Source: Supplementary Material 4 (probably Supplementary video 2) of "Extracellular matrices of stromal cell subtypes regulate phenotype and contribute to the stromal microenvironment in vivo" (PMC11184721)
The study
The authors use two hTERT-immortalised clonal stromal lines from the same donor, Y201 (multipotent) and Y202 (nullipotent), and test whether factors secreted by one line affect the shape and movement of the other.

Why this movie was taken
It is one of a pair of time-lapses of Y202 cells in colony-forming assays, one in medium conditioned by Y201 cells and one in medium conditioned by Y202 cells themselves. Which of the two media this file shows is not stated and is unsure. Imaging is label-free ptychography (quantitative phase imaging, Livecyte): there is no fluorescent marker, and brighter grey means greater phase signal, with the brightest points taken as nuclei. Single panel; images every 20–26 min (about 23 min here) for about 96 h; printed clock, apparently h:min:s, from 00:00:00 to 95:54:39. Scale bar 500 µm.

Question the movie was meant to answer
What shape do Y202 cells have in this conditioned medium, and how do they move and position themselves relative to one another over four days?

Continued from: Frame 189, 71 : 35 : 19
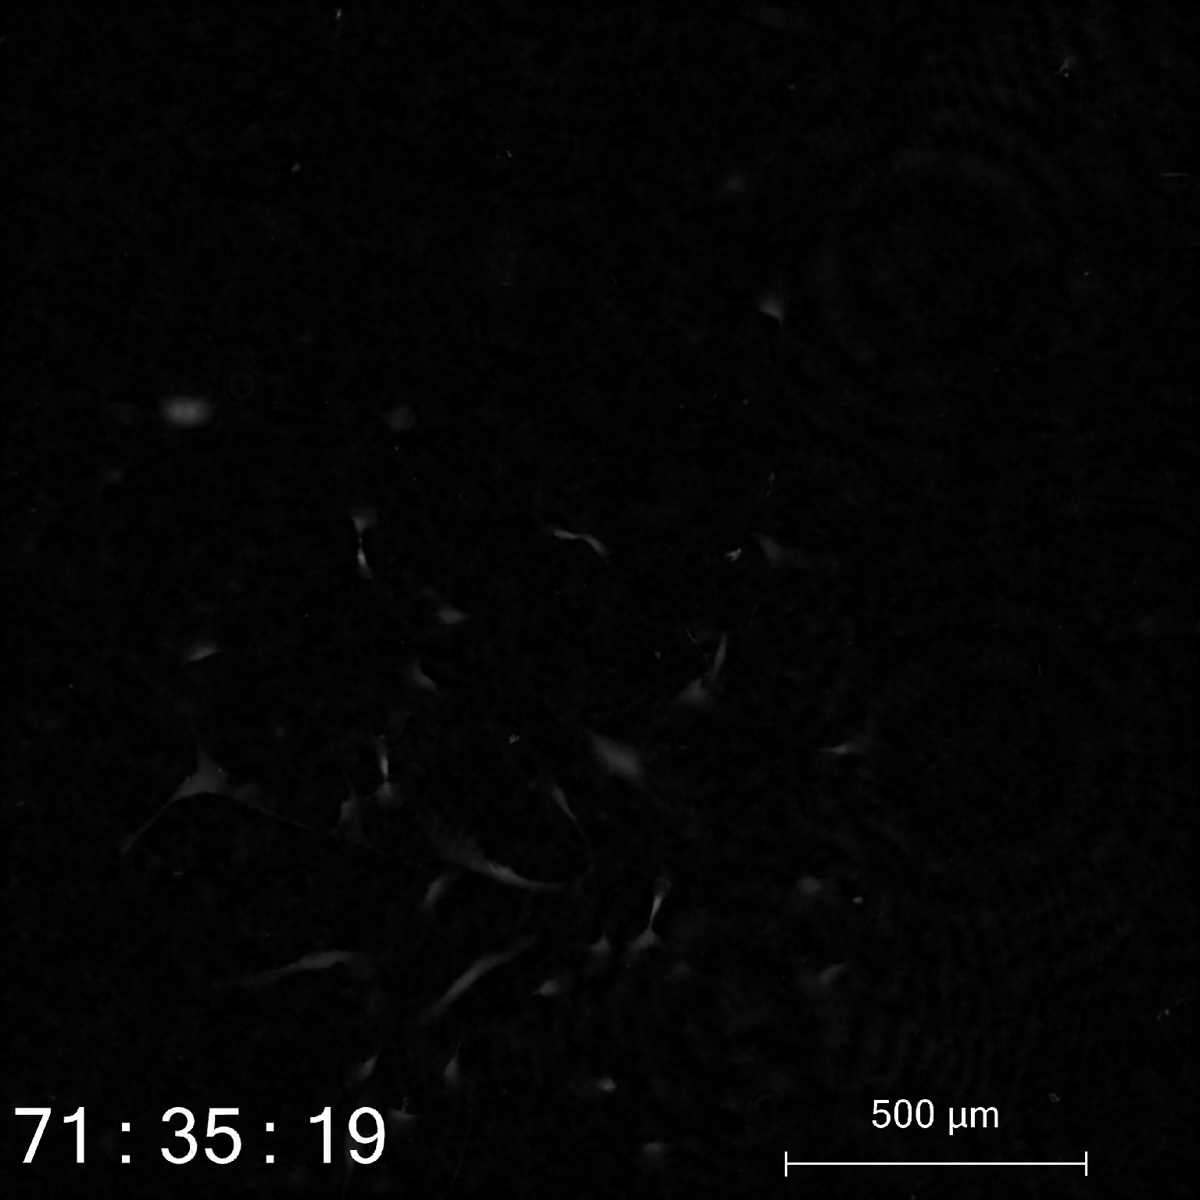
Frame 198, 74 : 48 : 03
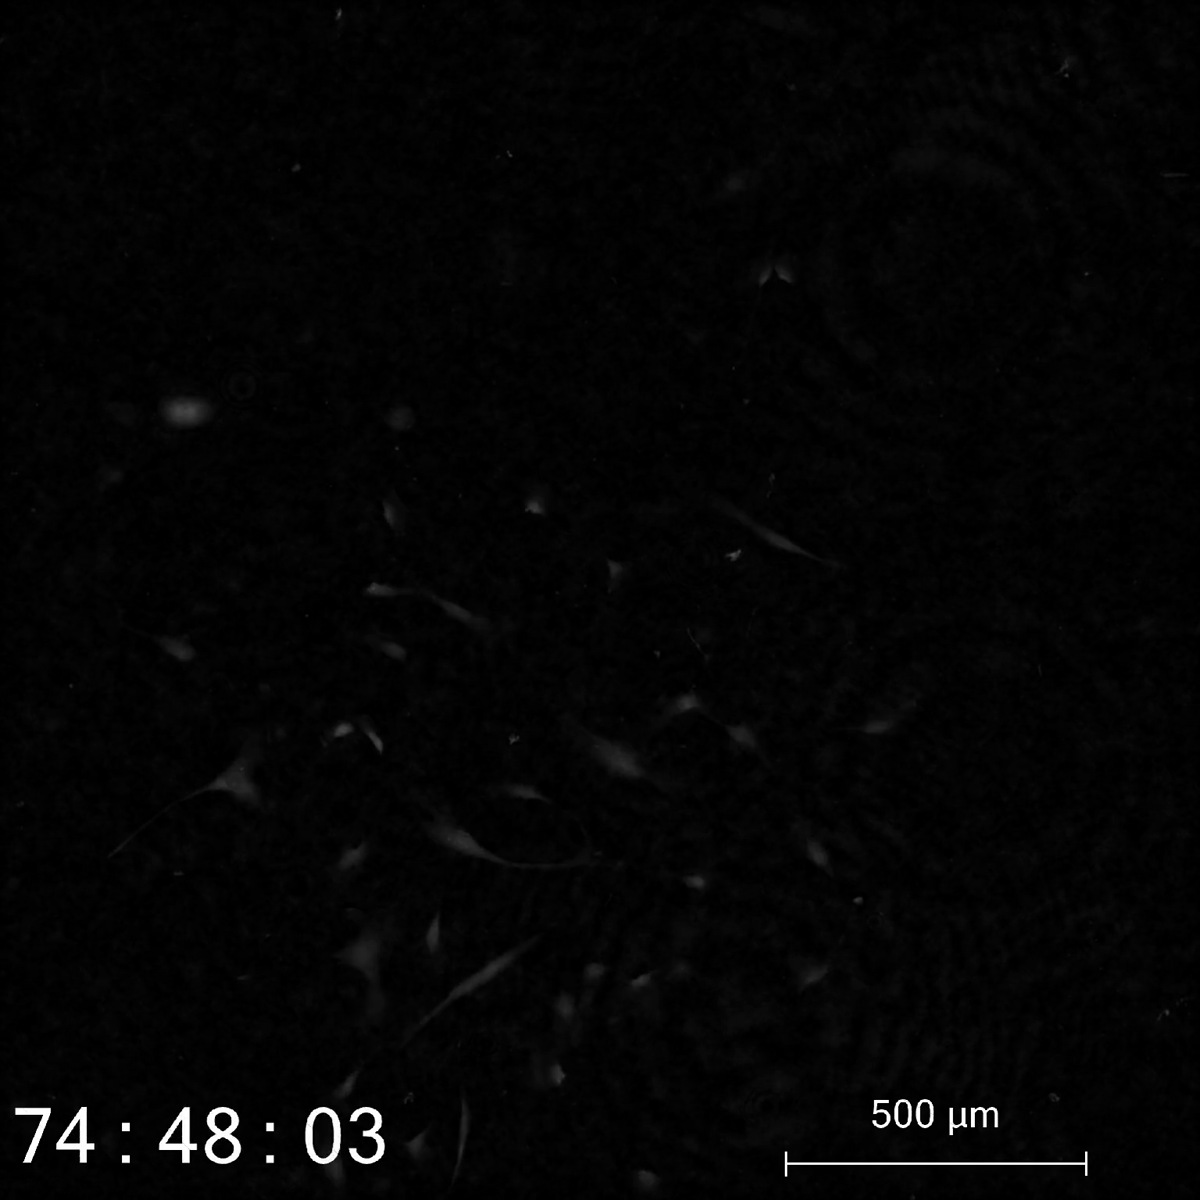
The Y202 colony adds one clear division while the last burst's daughters separate, taking it to about 35 bodies, some of them at the lower edge. The outward-moving uppermost cell, isolated from the group, rounds to a dense point at 72:30 and is two bodies by 72:57, so cycling does not need close neighbours. The curved upper pair resolves into two cells by 72:02, now about 170 µm apart.

Sisters disperse unevenly. The lower-right pair loses its bridge by 72:30 and ends about 190 µm apart, while one upper-left daughter lines up against an unrelated cell. The left-central sisters swing into an arch and stay about 50 µm apart; the uppermost pair remains closer still. Dispersal is thus a tendency, not a fixed programme.

The far-left cell gives up its inward arm but keeps its outward tail, moving back about 60 µm. The lower-left spindle broadens as its tail retracts, whereas an upper-right cell stretches into a spindle, again showing shape switching without division. The broad central cell remains single.

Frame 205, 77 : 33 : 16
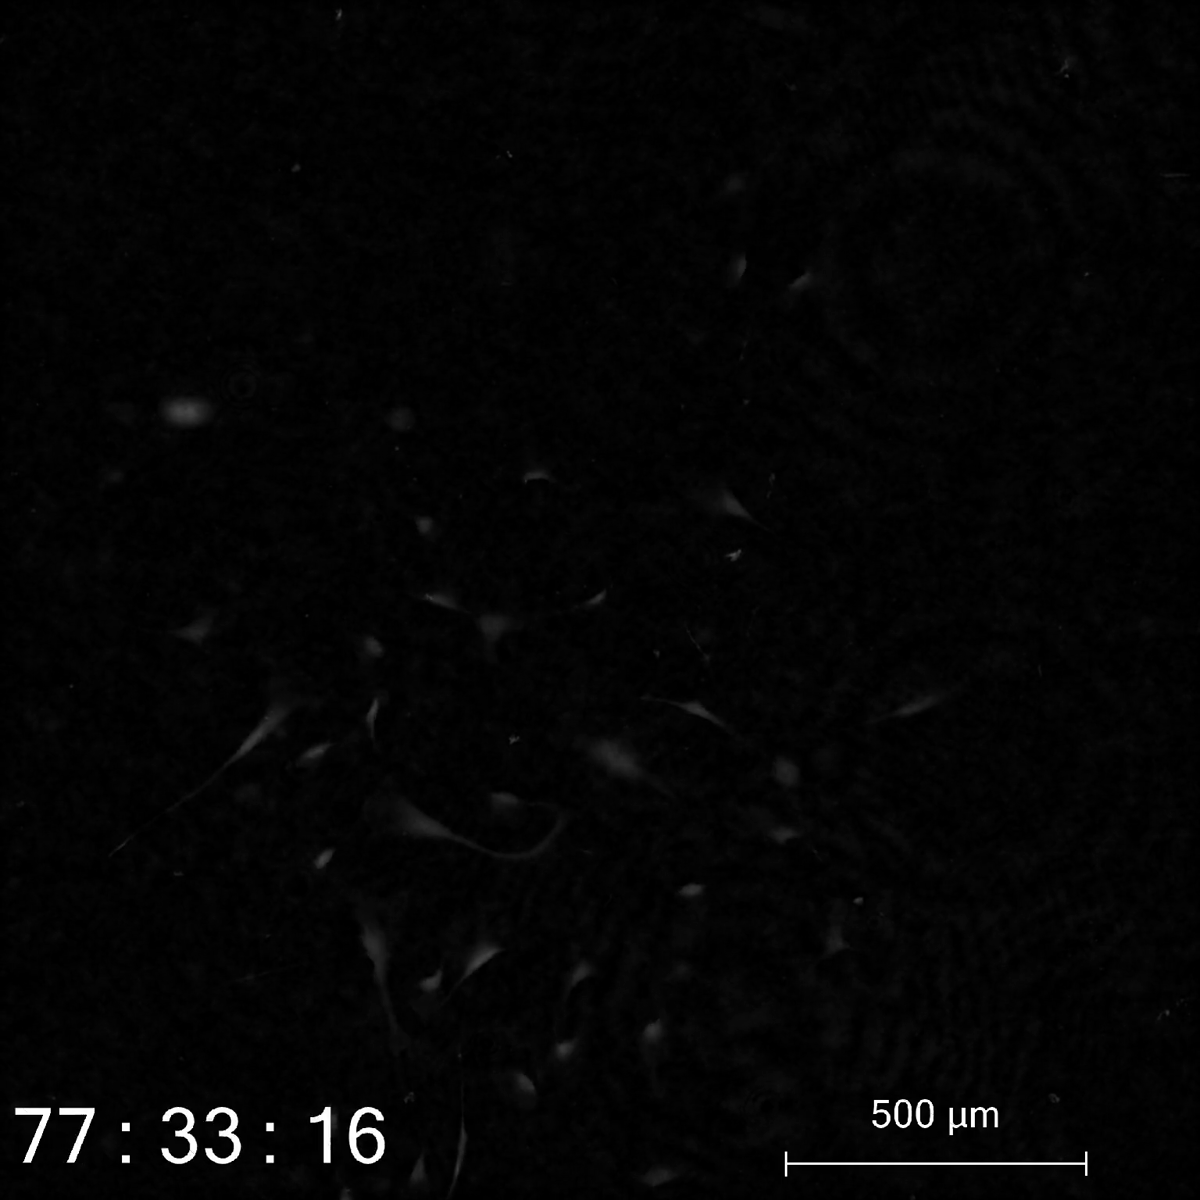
The Y202 colony is between division bursts: no clear new division appears, the count stays near 34, and most cells are repositioning. The uppermost sisters, touching at 74:48 and about 70 µm apart at 76:10, now lie about 110 µm apart. The left-central sisters open their arch to a similar spacing. The earlier exceptions to dispersal were therefore mostly delays.

Two cells show contrasting rear adhesion. The far-left cell crawls inward about 90 µm while its outer tail tip stays in place, stretching it to about 450 µm; firm rear anchorage, rather than a lack of forward traction, probably holds it. The upper-right spindle instead draws in its tail and advances about 110 µm, roughly 40 µm/h, with a broad front. Below the centre, a cell with a fan-like front moves away from its long curved process, whose far end is also withdrawing.

Shapes keep switching without division: a lower spindle halves its length as a three-armed neighbour elongates. The broad central cell remains single and nearly still.

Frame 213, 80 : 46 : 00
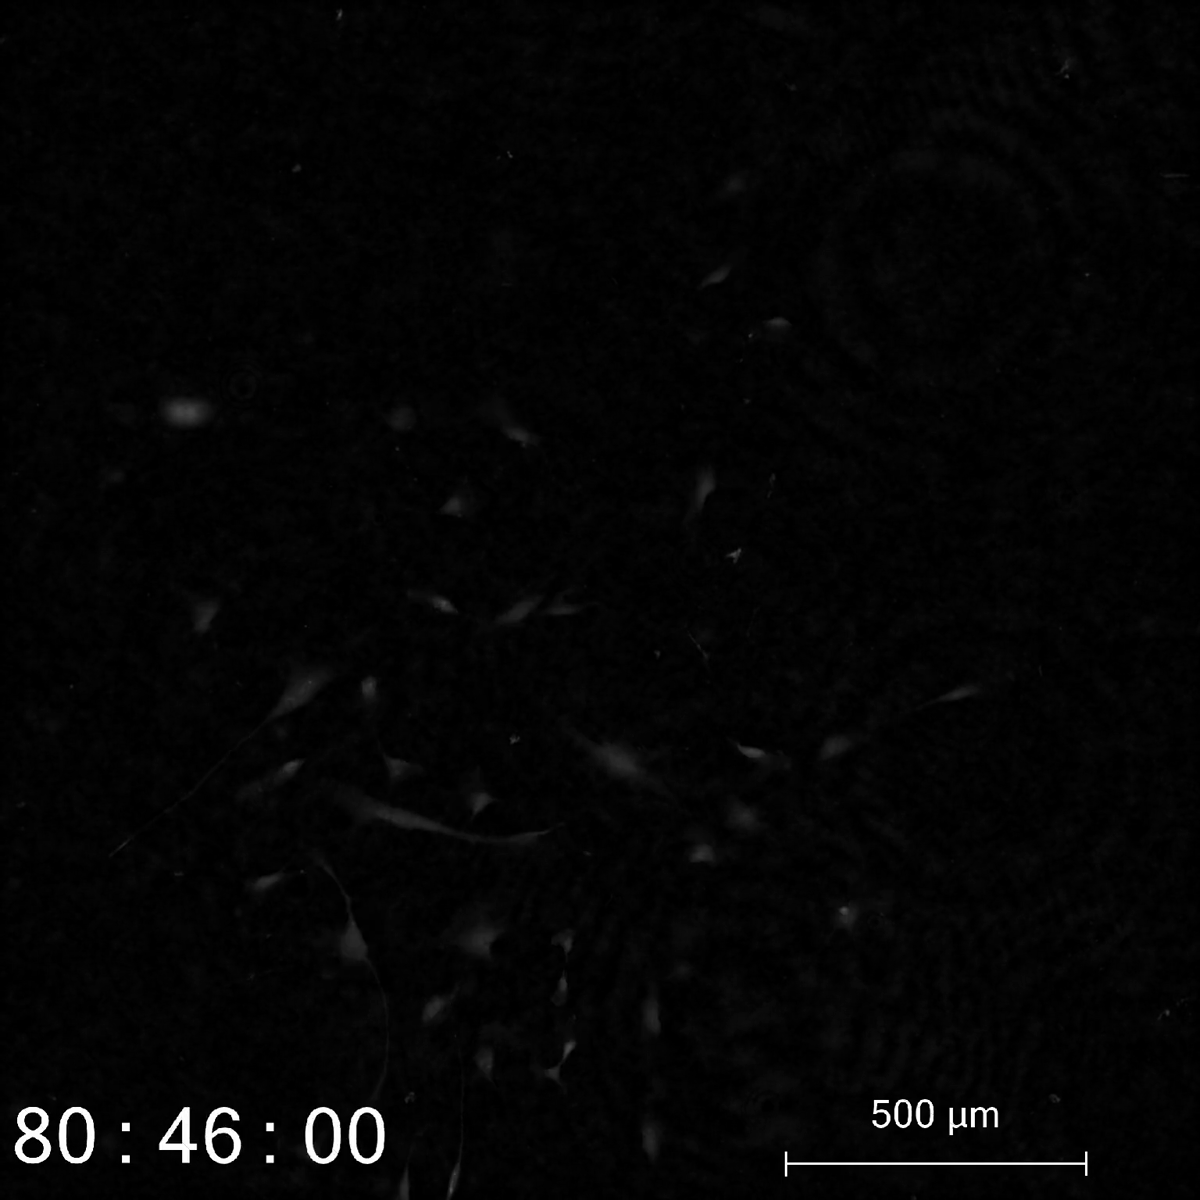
The Y202 colony starts dividing again in its lower group, where two divisions within about an hour raise the count from about 34 to 36. One slender cell is a tight, strongly phase-dense doublet by 79:23. By 80:18 its daughters are respreading in line, and they now lie about 80 µm apart. A cell just below is a pair at 80:18 and still joined at 80:46, probably by late cytokinesis. They may share ancestry and cycle timing, but I have not traced their lineage.

Elsewhere, anchorage shapes the cells. The far-left cell advances about 80 µm while its tail tip holds, thinning the tail to a thread as its whole length reaches about 500 µm. The fan-fronted cell's hooked process straightens, probably as curved attachments release under tension. The lower-left cell trades its broad front for a narrow leading process, becoming long at both ends.

Two of the upper trio meet nearly end to end, again tolerating contact. The broad central cell remains single and in place.

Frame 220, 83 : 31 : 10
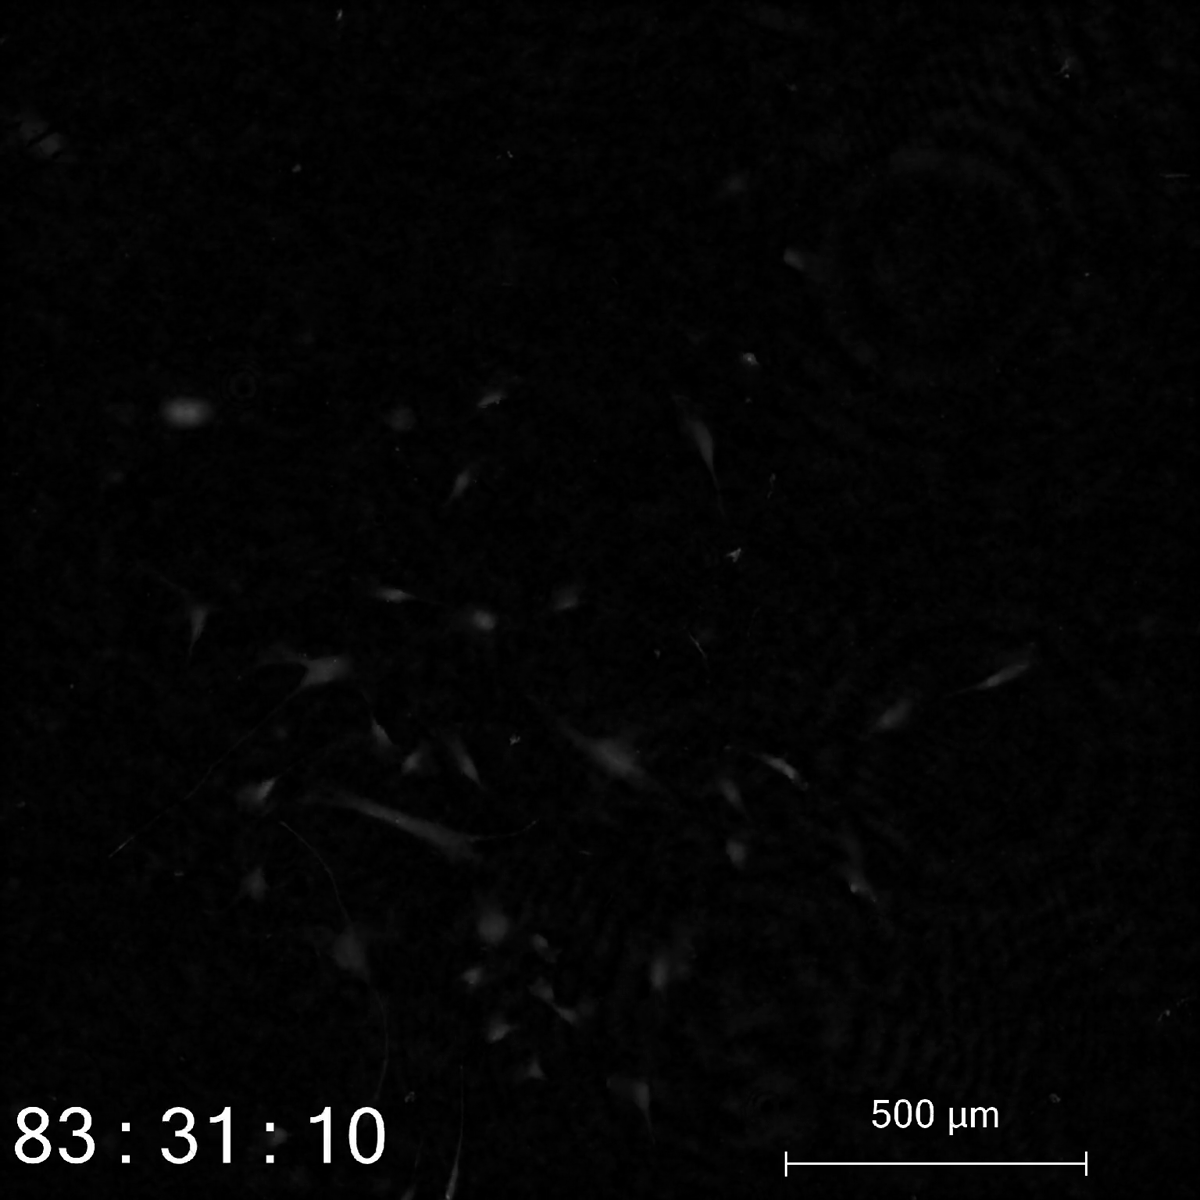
The Y202 colony mainly rearranges, with one probable new division. The right-hand spindle rounds into an intensely phase-dense body at 82:36, looks like a tight doublet at 83:03, and is a thin streak by 83:31. This is probably two daughters respreading in line, although they are not yet resolved, so the count is 36 or 37, with some cells at the lower edge. In the upper trio, the end-to-end pair has parted and its middle member is now compact, either retracting or entering mitosis.

The uppermost sisters swap sides and end about 180 µm apart, one travelling roughly 50 µm/h. Daughters of the two recent lower divisions mingle instead, so separating from a sister can bring a cell close to others.

The long fan-fronted cell appears to reverse polarity: its broad end narrows while its mass shifts into the former tail. The far-left cell's tail tip still holds as its body grows a second process. The lower-left cell extends its upper thread, reaching nearly 500 µm. The broad central cell remains single and still.

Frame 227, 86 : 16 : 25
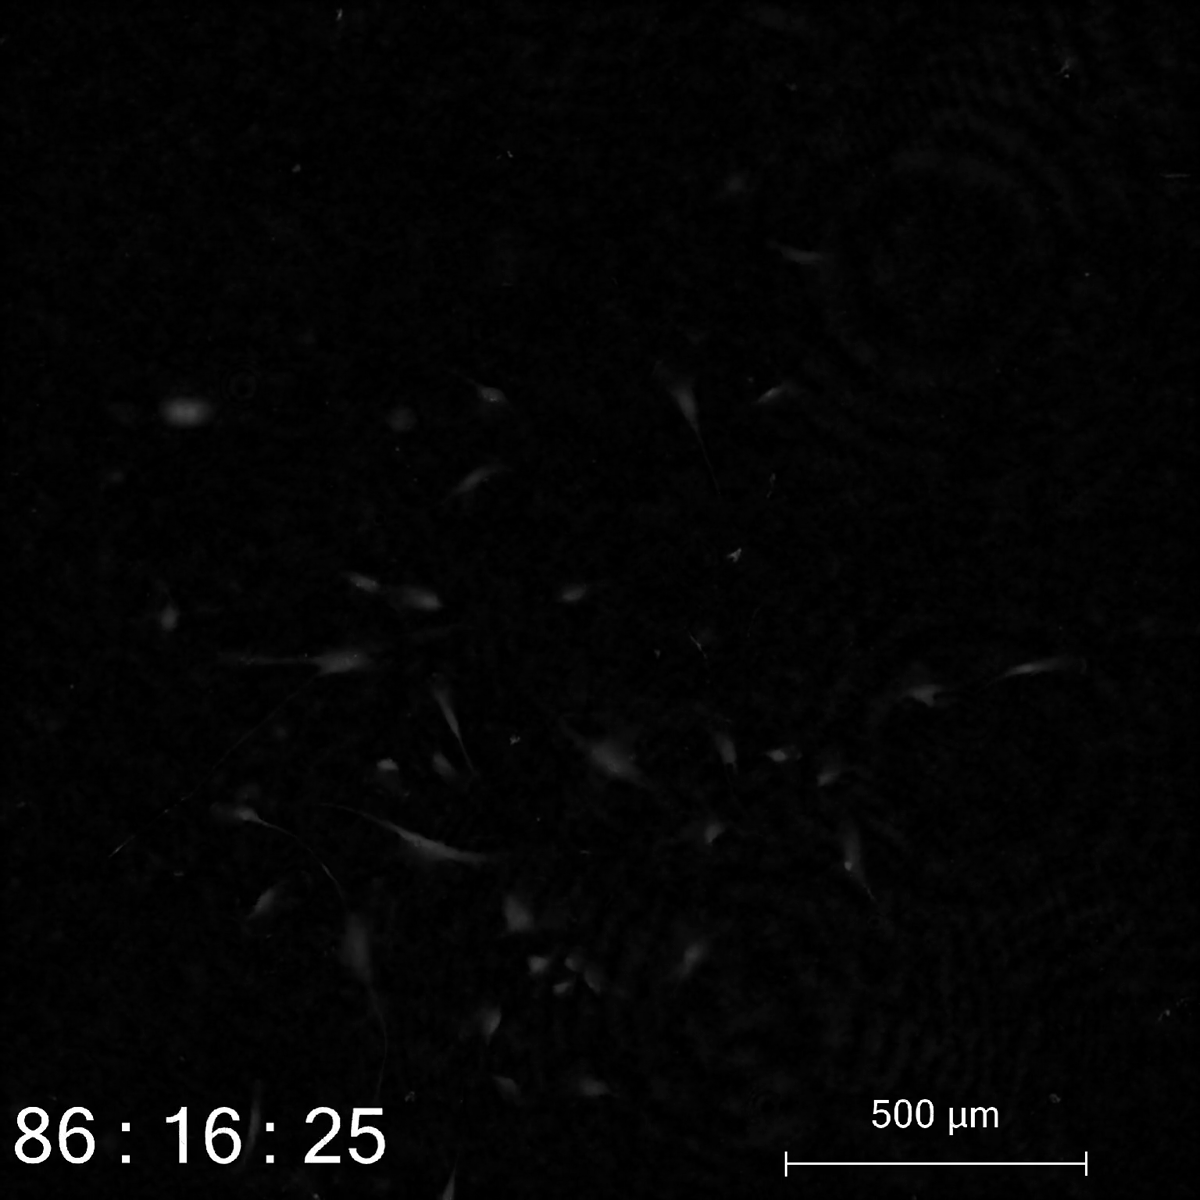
The Y202 colony completes the probable right-hand division and then mainly rearranges, with about 36 bodies in view as some lower cells slip over the field's edge. The earlier thin streak separates into two cells by about 85:21, now some 85 µm apart, confirming mitosis. The compact member of the upper trio was only retracting: it respreads without dividing and crawls about 115 µm to meet its neighbour end to end.

Cell spacing moves both ways. The uppermost sisters widen their gap to about 235 µm, whereas four small lower cells, probably including daughters of the two recent divisions, gather within roughly 100 µm of one another. Dispersal after division therefore does not prevent later clustering.

The long fan-fronted cell continues its apparent polarity reversal: its former broad end thins, its hook is withdrawn and its shortened body shifts toward that side. One left-hand cell reaches the lower-left cell's thread and becomes drawn out along it, perhaps guided by contact, although overlap is possible. The far-left tail tip still holds, now nearly 500 µm behind the cell body, and the broad central cell remains single and still.

